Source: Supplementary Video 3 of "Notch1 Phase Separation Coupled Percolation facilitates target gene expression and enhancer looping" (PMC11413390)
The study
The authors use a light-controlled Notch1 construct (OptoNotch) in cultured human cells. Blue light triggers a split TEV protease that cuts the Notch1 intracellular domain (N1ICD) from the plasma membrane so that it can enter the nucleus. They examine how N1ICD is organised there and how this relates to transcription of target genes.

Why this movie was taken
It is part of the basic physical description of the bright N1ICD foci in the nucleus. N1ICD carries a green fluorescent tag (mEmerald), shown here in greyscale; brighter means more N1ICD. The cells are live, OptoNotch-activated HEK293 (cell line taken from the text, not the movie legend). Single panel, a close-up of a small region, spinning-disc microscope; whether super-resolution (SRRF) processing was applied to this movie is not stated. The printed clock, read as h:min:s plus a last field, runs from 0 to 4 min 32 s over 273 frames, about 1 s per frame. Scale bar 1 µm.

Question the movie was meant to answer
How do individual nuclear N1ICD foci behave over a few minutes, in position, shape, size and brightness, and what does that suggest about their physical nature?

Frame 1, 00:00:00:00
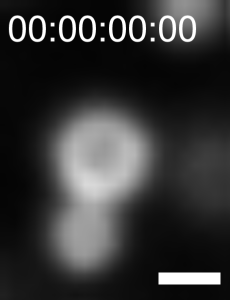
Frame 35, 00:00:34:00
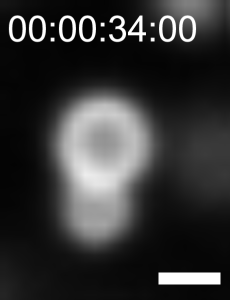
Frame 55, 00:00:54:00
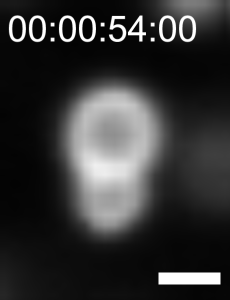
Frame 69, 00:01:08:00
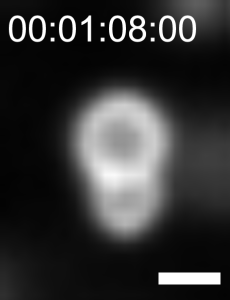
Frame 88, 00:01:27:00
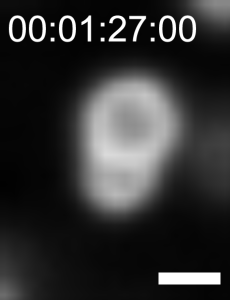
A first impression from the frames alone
N1ICD bodies have a persistent N1ICD-poor core inside a thick rim. Seen: the large body has a dimmer centre in essentially every frame, and the core survives drift, pivoting and fusion with another body. It moves and deforms with the body, which argues against a fixed optical pattern. Inference: N1ICD may form a shell around another phase (RNA, partner proteins or chromatin), or the body may be a vesicle-like hollow condensate. Blur from above and below means the true core could be much emptier than it looks. The background does not mention a hollow architecture.

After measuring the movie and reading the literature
Notch1 nuclear droplets have a dimmer centre
In the one fusing pair of Notch1 droplets filmed here, the larger droplet has a dimmer core inside a brighter rim in all 273 frames, which fits the hollow shells that the source paper itself already reports.

What could not be tested comes first. There is no raw stack, bead control, membrane dye or second colour, so this movie cannot say what fills the core or how empty it is. It shows one fusion of two bodies.

Within that limit the observation holds. In the larger, later fused, body the centre is dimmer than even the weakest side of the rim in 273 of 273 frames, at a median 74% of rim brightness. The same test passes only 1 of 30 simulated solid spheres and all 30 simulated shells. Saturation and repeated frames do not explain it.

Some measurements go the other way. The dip is weakest in the first seconds, and at frame 3 a solid sphere fits almost as well as a shell. The smaller body has no resolved core until about frame 37. My first tracking correlation was partly built in; an unconstrained search puts the darkest interior point near the body centre in 258 of 273 frames, with correlation 0.98 in x but only 0.67 in y. The dip becomes shallower late, when area and signal drop, probably through focus or tilt.

At frames 61, 121 and 271 the shell fits clearly better than the solid, whichever PSF or display gamma is assumed, but cavity size and filling stay undetermined. During fusion two rim peaks become three, as a second core appears behind a bright septum, and then two again. A shell around an N1ICD-poor core is therefore well supported for this body; its cause is not.

Of five other movies, Movie 6 shows a clear ring, Movie 4 a partial one and Movie 5 only fragments; two lack resolution. The positive ones are SRRF-processed. SRRF should be read with care: the paper's own error map is worst at the condensates, and not every body in Extended Data Fig. 12 is a ring. The unprocessed confocal ring in Fig. 3D is the better support; endogenous T-ALL rings are irregular.

The paper already makes this its own result: shell condensates, a core that excludes N1ICD, fusing rings, growth of a hollow core, and partners placed within. Poly-PR condensates show a similar architecture. What is left is the duration of one septum in one event, which overlap of blurred rims could explain. The finding is real, correctly read as a shell, and already published here.

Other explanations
(a) SRRF or sharpening artefact, about 5% for this movie. For: in Extended Data Fig. 6 the SQUIRREL error map shows its strongest errors at the condensates themselves, including a dark centre with a bright ring at the one body SRRF draws as a ring, while that body looks solid in the confocal panel at the printed contrast (RSE printed 37.32 in the figure but 3.732 in the caption). Movie 6's interior is exactly 0, so SRRF probably overstates emptiness. Against: this movie looks like interpolated confocal (inference; processing not stated), and Fig. 3D shows a ring in coarse confocal pixels. Solid-bead SRRF control: not found, not run.
(b) Display clipping: 1 of 273 frames saturated; rejected.
(c) Self-quenching or immature mEmerald in the centre, about 3%. Against: antibody rings of endogenous Notch1 in T-ALL cells, though irregular, incomplete and open to antibody-penetration bias; in vitro N1ICD-GFP droplets are bright throughout apart from small cavities. Not tested with a second fluorophore.
(d) Membrane vesicle or nuclear-envelope invagination, about 4%. Against: fusion, partial FRAP and loss with 1,6-hexanediol in the paper. No membrane marker found.
(e) Bleaching of the centre: core and rim show no steady decline; rejected.

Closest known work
Nearest: PMC11413390 (opened; the source). Same bodies, same hollow-shell reading, two rings becoming one in Fig. 3E. Left over: only the timing of the shared wall and the core/rim ratio in Movie 3, one event. PMC11465050 (opened, passages): optogenetic poly-PR nuclear condensates with hollow centres, probably fusing into hollow spheres >500 nm; different protein, fixed super-resolution rather than this movie. PMC13674738 (opened, passages): N1ICD nuclear 'notchosomes'; no hollow core found with the words searched. PMC12009431 (abstract only): hollow TFG condensate.

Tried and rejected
Solid sphere: no dip, fails the ring test 29 of 30, and fits worse at frames 61-271. Saturation and repeated frames. The constrained tracking correlation of a check was withdrawn as partly circular and replaced by a check. A check returned no output and is not used. Exact core emptiness: not recoverable. Movies 2 and 8: foci too small. Searches for an independent hollow Notch condensate and for imaging artefacts found nothing nearer.

